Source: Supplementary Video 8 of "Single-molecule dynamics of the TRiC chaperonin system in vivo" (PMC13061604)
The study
The authors track single molecules in living human U-2 OS cells to follow how the chaperonin TRiC and its co-chaperone prefoldin meet newly made proteins, using β-actin as the main client.

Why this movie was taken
It is a close-up of TRiC near an mRNA being translated into actin. Magenta is TRiC, with a HaloTag on its CCT4 subunit, labelled with JF646 dye; only about 3% of TRiC is labelled, so most is invisible. Green is β-actin mRNA carrying 24 MS2 stem-loops (presumably the full-length coding sequence), bound by GFP-tagged MS2 coat protein. The growing actin chain itself is not labelled; the mRNA marks where it is made. No drug treatment is mentioned. Two-colour TIRF imaging, both channels recorded simultaneously, 50 ms exposure per frame; only a layer less than 500 nm deep is seen, so a spot can vanish by leaving focus. The time span of this clip is not stated and no clock is visible in the frames supplied. The caption gives a 500 nm scale bar, but none is visible in those frames.

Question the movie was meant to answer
How do the positions of the TRiC and actin mRNA signals relate to each other over time?

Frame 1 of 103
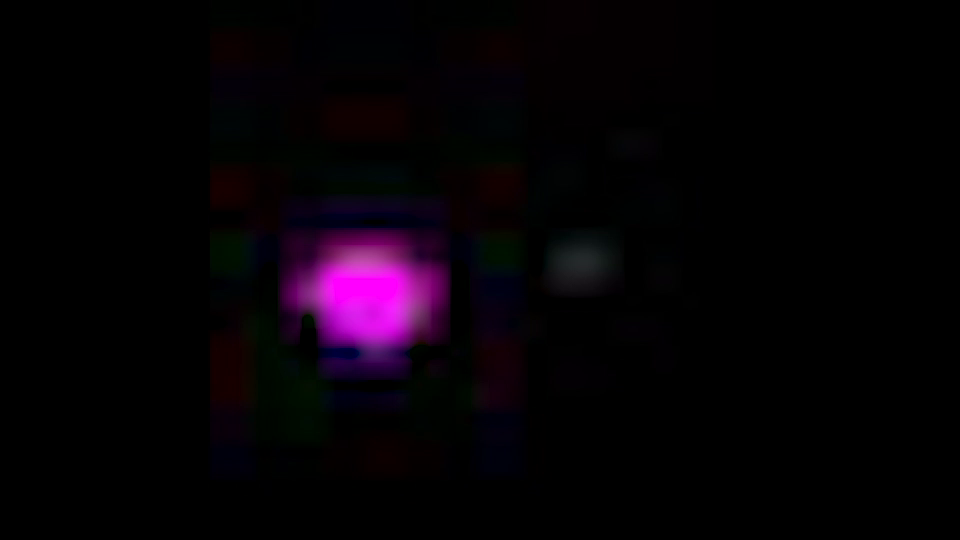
TRiC is a roughly 1 MDa chaperonin built from two stacked rings of eight different CCT subunits. Each ring encloses a chamber that uses ATP to close over a client and help it fold. Actin depends on TRiC to reach its native state, and other work shows that TRiC, often with prefoldin, can engage actin while the ribosome is still making it. A chaperonin working on a nascent chain should therefore stay near the mRNA and move with it, tethered through chain and ribosome, whereas one passing by should diffuse away within a few frames. The movie tests which happens, using the MS2-tagged β-actin mRNA to mark where the unseen chain is made.

At the start, a labelled TRiC gives one compact, strong CCT4 signal, probably from a single complex, blurred by diffraction far beyond its true size of about 16 nm. The mRNA does not stand out as a distinct spot. Paler patches along the TRiC signal's edge could be mRNA signal overlapping it, but at this signal level and compression that is uncertain. A faint neighbouring spot cannot be assigned to either molecule. One frame cannot separate binding from chance proximity, and with 97% of TRiC dark, other complexes may be present unseen.

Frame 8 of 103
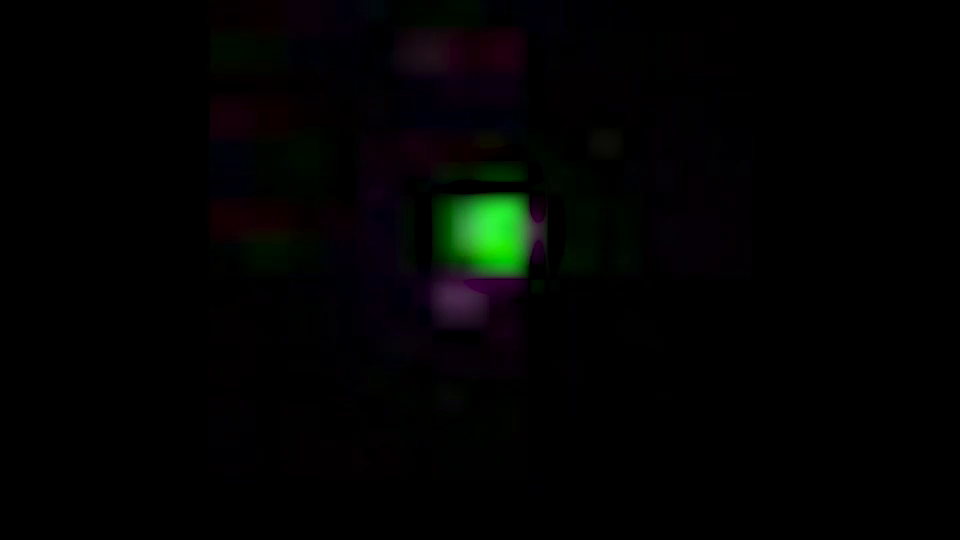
TRiC and the actin mRNA come together over this interval, as expected if a freely diffusing chaperonin meets a translating mRNA, though chance crossing looks the same this early. They start well apart. The mRNA then shifts toward TRiC while TRiC moves toward it, until the two signals nearly touch. The faint neighbour I could not assign earlier was probably this mRNA, since a clear MS2 signal appears close to that place.

The mRNA then brightens sharply as the CCT4 signal fades to a weak patch beside it. Gain of coat protein on the stem-loops is unlikely to be that fast, so the mRNA probably moved closer to the coverslip, or slowed and blurred less. TRiC may have shifted in depth, moved faster, or its dye may have blinked; fading need not mean departure. A second weak CCT4 patch briefly flanks the mRNA, so TRiC's identity across this step is uncertain. Shared movement from here would argue for tethering.

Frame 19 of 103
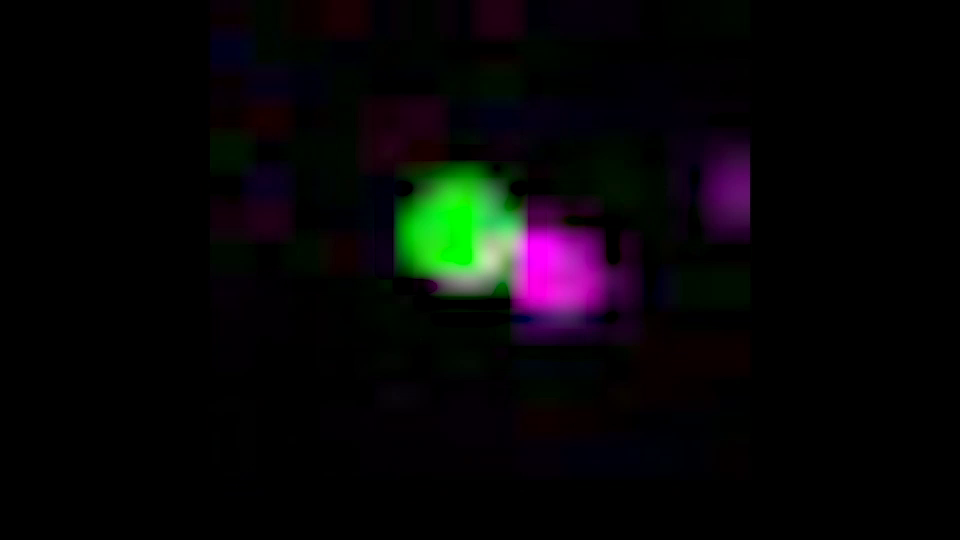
TRiC lingers beside the actin mRNA instead of diffusing off, which favours engagement with something there, probably a nascent chain, over a chance crossing. The mRNA stays nearly still, so shared movement, the test I proposed, cannot yet be applied. Around it, the CCT4 signal passes from one flank to the next, strengthens, fades almost away, overlaps the mRNA's edge, and ends bright, shifted outward but still touching one corner.

Some frames repeat the one before, leaving ten distinct exposures here. At 50 ms each they last about half a second, in which a freely diffusing TRiC would probably travel well beyond this small neighbourhood. Other CCT4 signals away from the mRNA are seen only briefly, as expected for passing complexes. The final distance between the two centres, a little under one mRNA spot width, is large for a tight tether. A flexible polysome, motion blur or localisation error might explain part of it, but the fading also allows successive TRiCs visiting the same mRNA, or one now leaving.

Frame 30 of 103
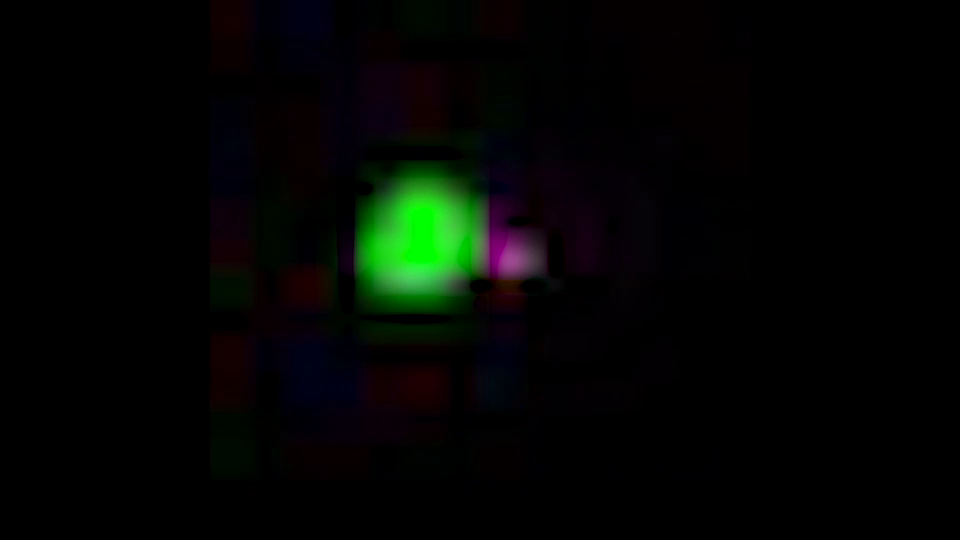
TRiC keeps reappearing beside the actin mRNA, but this interval weakens the case for one continuously bound chaperonin. CCT4 signal first closes back over the mRNA's edge. One exposure later no clear signal remains next to the mRNA, while a strong one sits far off at the edge of the view. Within a 50 ms step, free diffusion could carry a TRiC that far, so this may be the earlier complex leaving or an unrelated one passing.

CCT4 signal then overlaps the mRNA strongly, dims to a trace at its margin, recovers on one flank, nearly disappears and ends as a weak spot on that same flank. The clear absence lasts a single exposure. Repeated visits would give this pattern, and so would one tethered complex moving in depth or blinking.

The mRNA ends displaced by up to about half its width, and the flanking TRiC is displaced in a similar direction from where it last stood out clearly. That is a first hint of shared movement, as a nascent-chain tether would produce, but the faint CCT4 signal in between leaves it inconclusive.

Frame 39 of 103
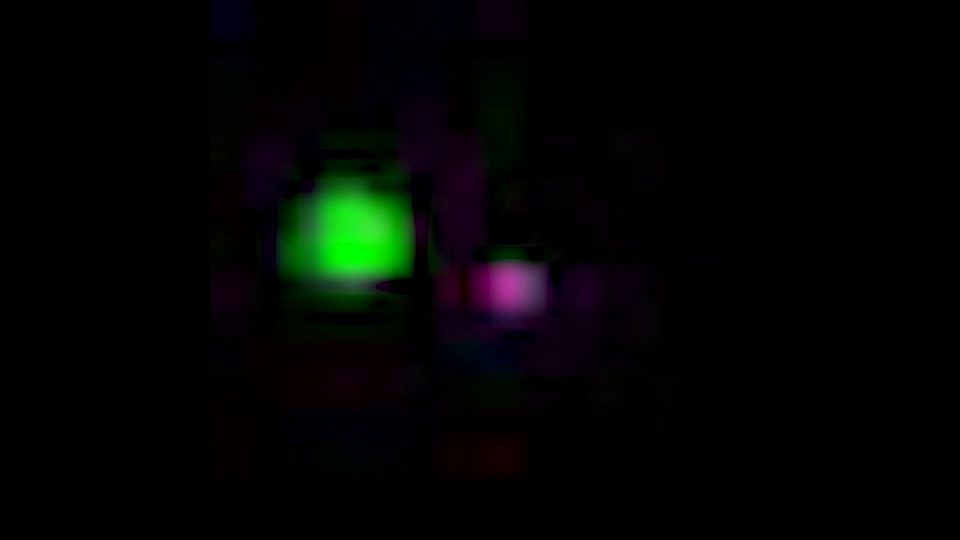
TRiC now keeps to one flank of the actin mRNA, which supports a single labelled complex lingering there better than the on-off pattern before, although it is not seen without a break. On that flank the CCT4 signal grows from a weak spot to a strong one, dips, recovers, is missing for one exposure and comes back weak. Changes in depth, motion blur or dye output could each cause this without TRiC binding or leaving, and so could a departure followed by a new arrival.

The pair nevertheless drifts apart. The mRNA stays nearly still, then moves away from TRiC, which shifts mostly sideways and follows only slightly. By the end their separation exceeds one mRNA spot width. This counts against the shared movement I suggested earlier and is hard to explain by a short nascent-chain tether, although an extended polysome might account for part of it. TRiC is probably confined nearby, loosely associated or starting to leave.

One frame in five repeats the one before, so at 50 ms per new exposure the interval covers about 0.35 s.

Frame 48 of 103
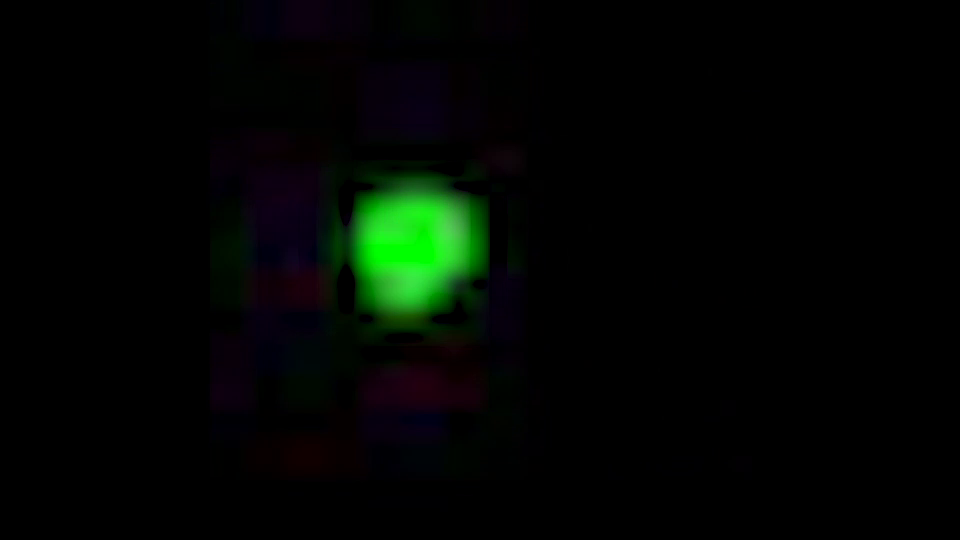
TRiC returns to the actin mRNA after drifting off and is then lost again, which fits repeated short contacts near a translation site better than one steady hold. The CCT4 signal brightens once and comes nearer, then is weak and more than a spot width away when it disappears. Within two exposures, about 0.1 s, the mRNA's near side pales, as faint overlapping CCT4 would make it. A strong CCT4 signal next touches the mRNA on the same side, overlaps its edge, and is gone by the end.

So short an absence suits the same complex leaving the thin illuminated layer and coming back, or its dye blinking, but another TRiC could also have arrived. With only 3% labelled, a second labelled complex reaching the same flank so soon is less likely unless something there recruits TRiC, but the movie cannot identify it.

Before the signal is lost, both molecules shift the same way once; after its return, the mRNA moves toward TRiC as the signals merge. Shared movement thus remains unproven. The mRNA itself persists, wandering by up to about half its width, as a large, slow or confined particle would, with or without TRiC visible beside it.

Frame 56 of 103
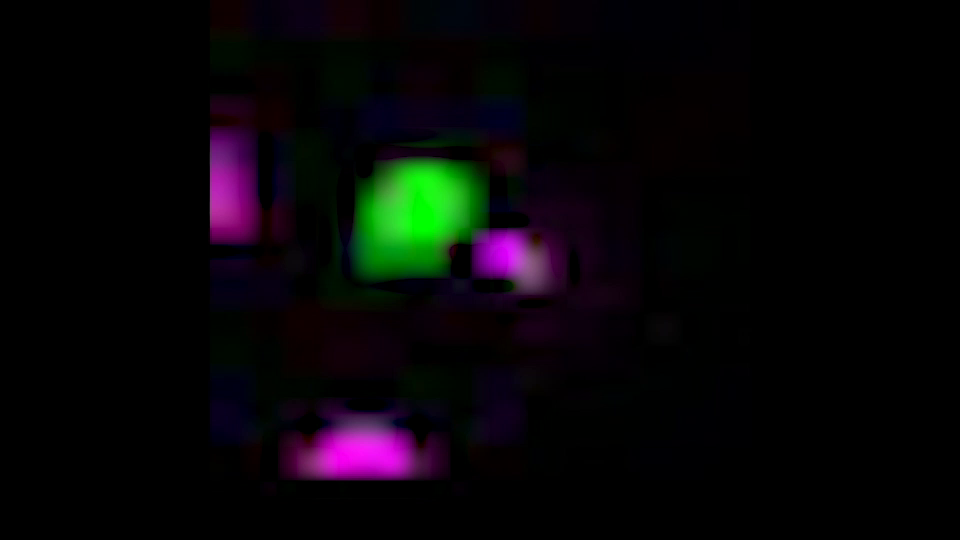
TRiC again meets the actin mRNA, overlaps it and then sits beside it, which adds to the case for repeated, brief encounters at this site. The mRNA is first seen without clear CCT4 signal. A weak CCT4 signal then appears at its edge and becomes a strong overlap, mainly because the mRNA moves toward TRiC, which hardly shifts. Next, a weak CCT4 spot stands off to an adjacent flank, then brightens and draws close enough to touch. If this is one complex, it moved sideways while the mRNA moved back the other way, so a short, rigid tether is unlikely, though a long nascent chain or flexible polysome could allow it.

By the end, two more strong CCT4 signals lie well away from the mRNA. I earlier argued that sparse labelling made a second labelled visitor less likely; three signals at once in so small an area weaken that, making exchange of complexes or chance encounters more plausible.

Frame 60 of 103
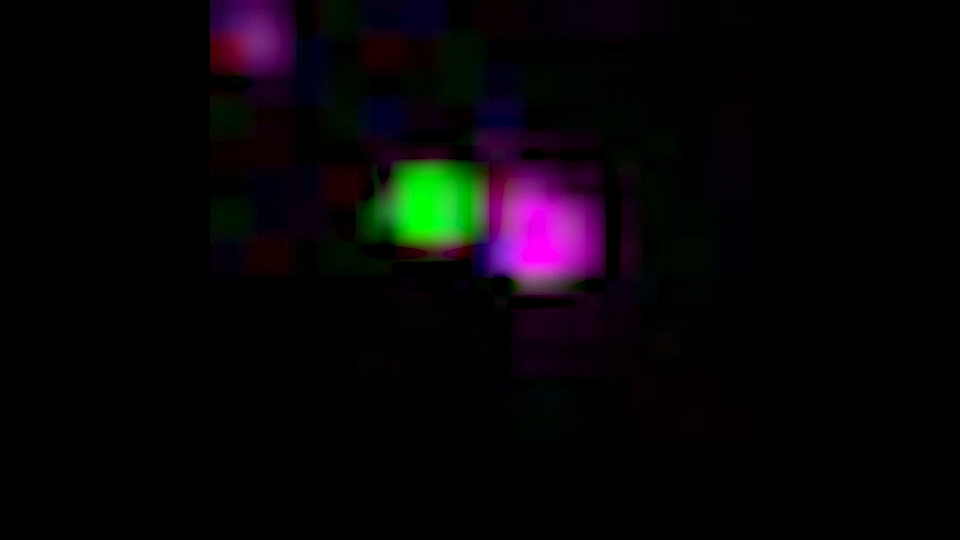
TRiC stays on the same flank of the actin mRNA while other labelled complexes come and go, the clearest sign so far that something at this site holds it back. A CCT4 signal touches or nearly touches the mRNA in every frame, dimming slightly and then becoming strong. The distant CCT4 signals disappear, and new ones show up elsewhere for about a frame each, as expected for complexes diffusing freely or crossing the thin illuminated layer. These passers-by act as an internal comparison and shift the balance back from chance encounters, which I favoured last time, toward retention, probably on a nascent chain.

TRiC edges outward by a fraction of a spot width, and the mRNA follows less, within the usual flicker, so shared movement is still unproven. The final brightening could be the same complex nearer the coverslip or less blurred. It could also be a newcomer: a strong CCT4 signal lay nearby just before and is no longer seen there.

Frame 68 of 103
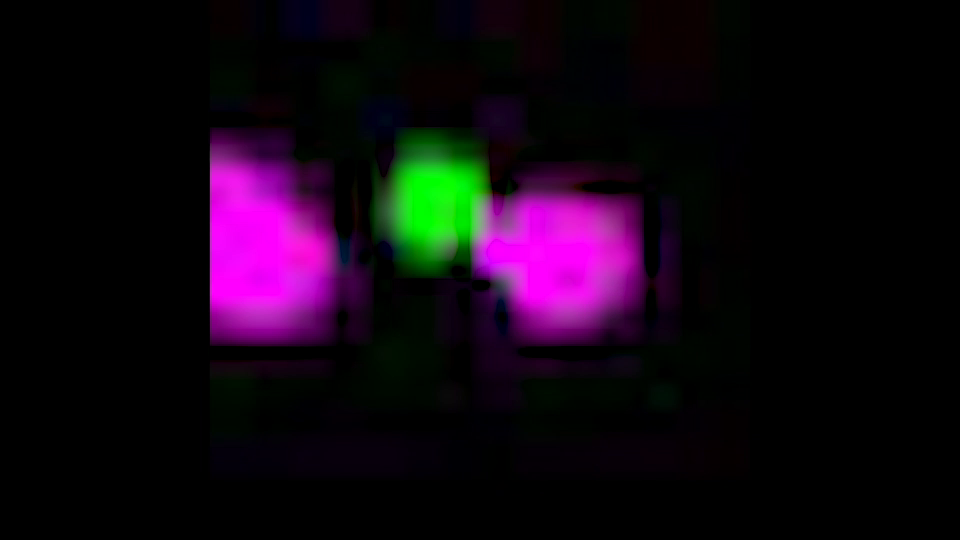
TRiC remains beside the actin mRNA on the same flank throughout this interval, extending the longest uninterrupted association so far and strengthening the case for retention, probably through a nascent actin chain. The CCT4 signal there dims, then ends bright, while the gap to the mRNA changes by only a fraction of a spot width. Because the mRNA itself barely moves, this shows confinement beside it but still cannot show that the two travel together.

A second CCT4 signal behaves quite differently, appearing below the mRNA and advancing step by step round its opposite side, with one exposure missing between sightings. The progressive path, over about 0.3 s, suggests one slowly moving TRiC more than several passing ones, although that remains a guess. If so, a complex can stay in view this long without touching the mRNA, which weakens the contrast I drew with brief passers-by. While it is missing, the flanking CCT4 signal briefly elongates and overlaps the mRNA's edge, so a second TRiC may have come alongside; rapid movement of the resident during the exposure would look similar. With two labelled complexes so close together, exchange at the flank remains possible.

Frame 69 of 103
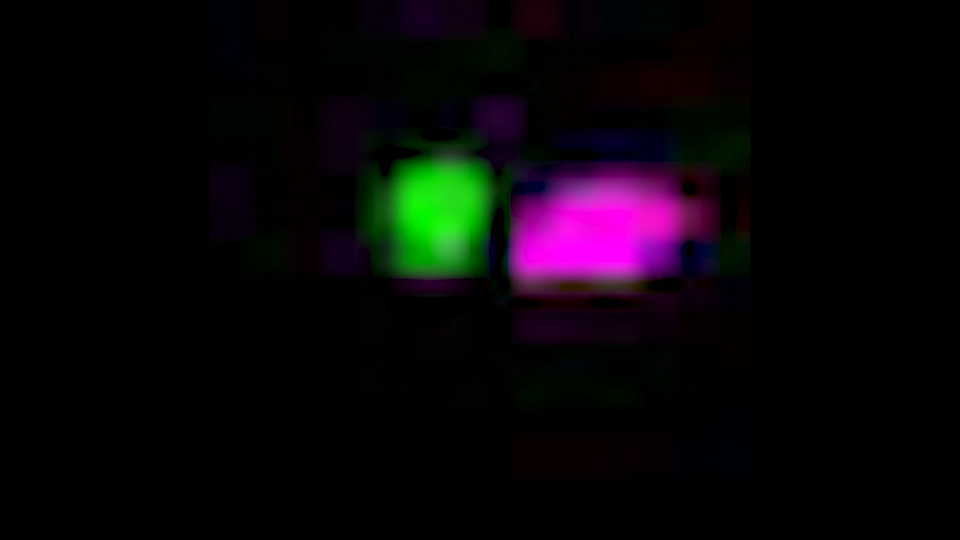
The second TRiC is lost while the complex flanking the actin mRNA stays, a side-by-side contrast that modestly supports retention at this site. In one frame step the strong CCT4 signal on the far side of the mRNA disappears completely. It was already at the limit of the view, so that complex probably diffused out sideways or in depth, although blinking or bleaching of its dye would look the same.

The resident TRiC keeps its strong signal on its usual flank but no longer touches the mRNA's edge. It shifts outward and slightly along the flank by a fraction of a spot width, and its signal is stretched sideways, probably by movement during the exposure. The mRNA hardly moves. This is within the earlier flicker, so it fits a loose or flexible tether and is not evidence of release. One step also cannot exclude that the two complexes swapped places.

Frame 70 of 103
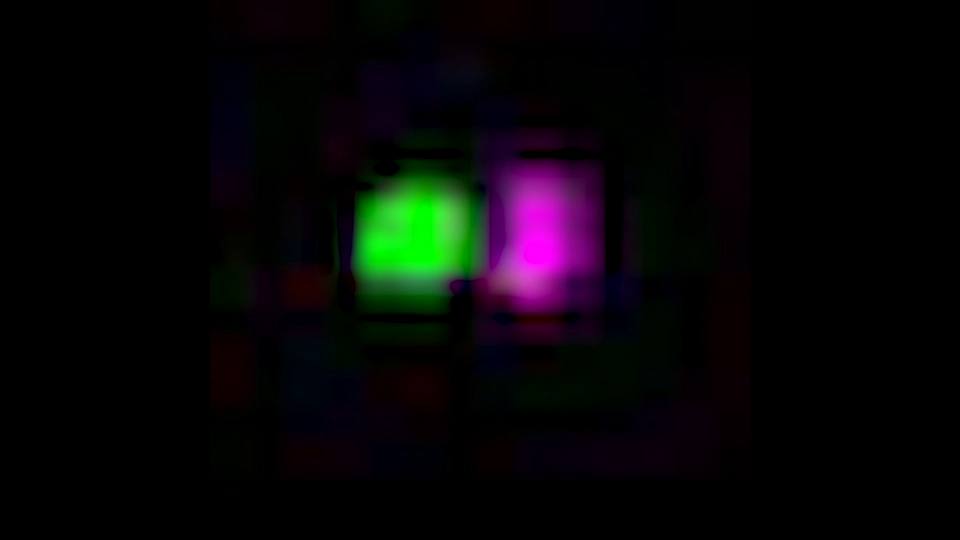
TRiC stays with the actin mRNA and, for this one step, the two move broadly the same way. That is what a nascent-chain tether would predict, though a single step cannot establish it. The mRNA shifts by roughly a third of its spot width, partly away from the flank TRiC occupies and about equally along that flank; TRiC moves mainly in the first of these directions. Its near edge keeps pace with the mRNA, so the gap stays narrow, while its centre goes nearly twice as far. The outward shift seen one frame earlier is therefore reversed, which supports reading it as play in a loose tether and not the start of release.

The CCT4 signal also becomes dimmer and loses its sideways stretch. TRiC probably moved less along that axis during this exposure, or a second complex blurred into it has gone; most of the extra shift of its centre comes from losing that outer portion. The shift is close to the usual flicker, and a small drift of the cell or stage would carry both molecules together just as well. No second labelled TRiC reappears.

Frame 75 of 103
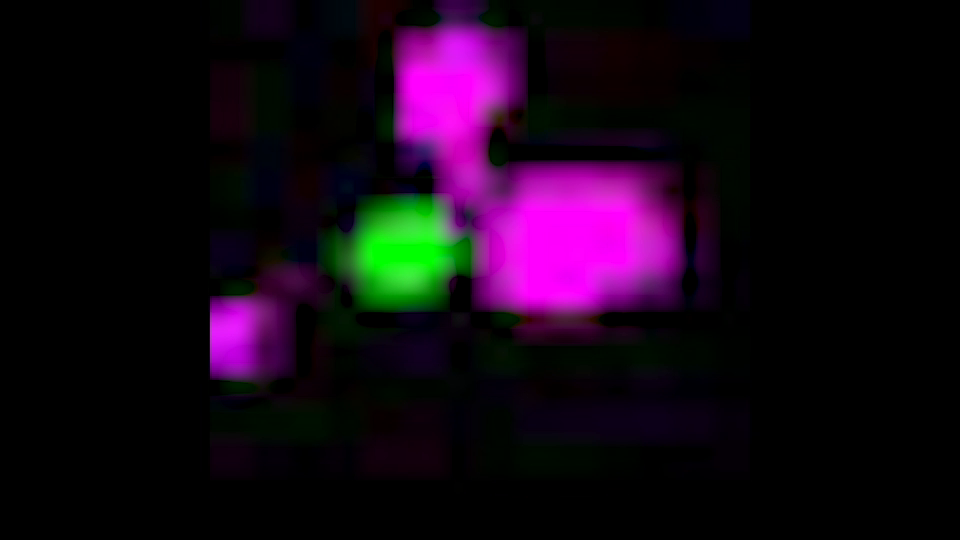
TRiC keeps its place on the usual flank of the actin mRNA, and by the end more labelled TRiC has probably gathered there, as expected if several nascent chains on a polysome recruit chaperonins. The flanking CCT4 signal first shrinks and overlaps the mRNA's edge, separates slightly as a dim, compact spot, then widens abruptly over the last two steps. Its inner side stays close to the mRNA while it spreads outward to well over its earlier width. One complex nearing the coverslip would brighten and look somewhat larger, but this width suggests a second complex or fast movement.

Other TRiCs come and go at the edge of the view. At the end, a strong one lies on an adjacent side, joined to the flanking signal by a weaker bridge. This could be a complex moving during the exposure, or merely overlapping blur.

The shared step seen last time does not continue consistently: the mRNA later shifts away while TRiC spreads outward. Retention is supported, but joint travel is not.

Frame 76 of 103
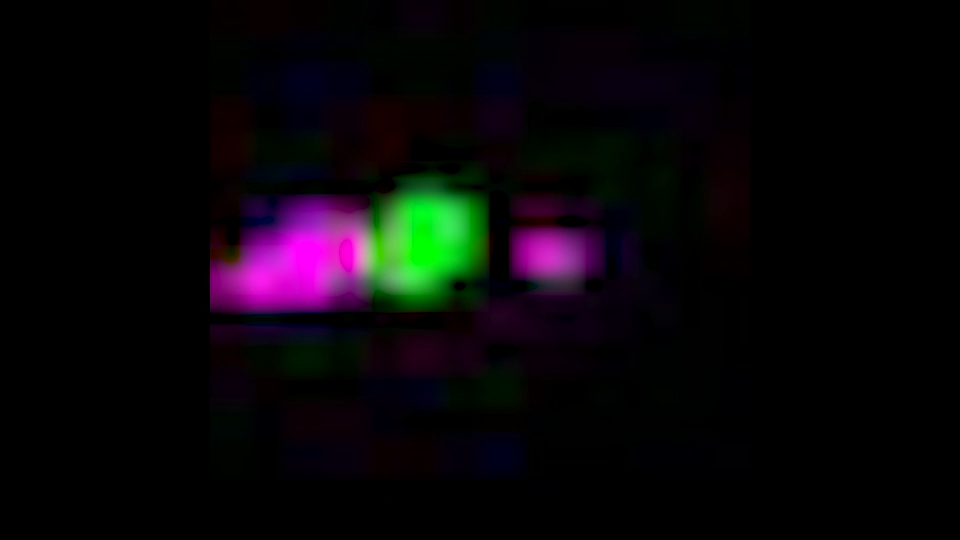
TRiC on the actin mRNA's usual flank returns to one small, dim spot in a single step, while other labelled TRiC appears against the mRNA's opposite side. The broad CCT4 signal seen last time was therefore short-lived, and my suggestion that several chaperonins had gathered on a polysome now looks weaker; a passing complex blurred into the resident, or fast movement during the exposure, explains it better. The compact remainder could be the original resident, again with a small gap to the mRNA, but exchange between frames is possible.

The strong TRiC on the adjacent side is gone. The new signal, stretched from the edge of the view until it touches the mRNA, could be that complex, the one previously at the edge, or both. Its length suggests rapid movement or two complexes, so contact need not mean binding.

The mRNA shifts about a quarter of its width toward the resident, within its usual wandering, so shared movement remains unproven.

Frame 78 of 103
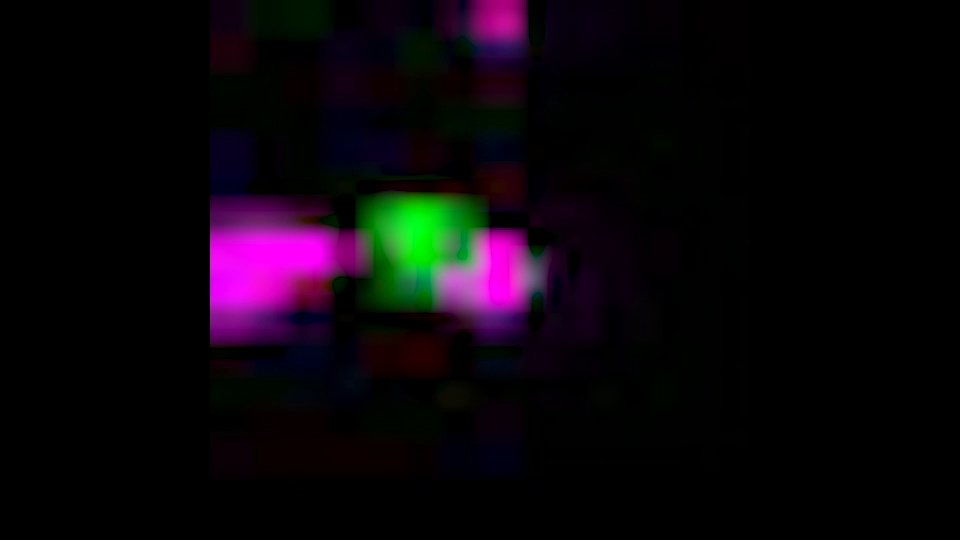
TRiC on the usual flank closes back onto the actin mRNA, as a complex held by a loose, flexible link such as a nascent chain on a polysome would do. The small, dim, separate CCT4 spot is replaced by a strong signal about half an mRNA width closer, overlapping the mRNA's near edge. Since the mRNA hardly moves, TRiC accounts for nearly all the approach, so this again shows confinement beside the mRNA but not joint travel. The brightening suggests that TRiC is nearer the coverslip or blurred less, but a newly arrived complex, alone or alongside the resident, is equally possible.

On the opposite side, the strong CCT4 signal withdraws toward the edge of the view, leaving only a weak extension at the mRNA. That supports reading its earlier contact as passing proximity, although the complex has not left. Another labelled TRiC appears far from the mRNA, so chance visitors remain common here.

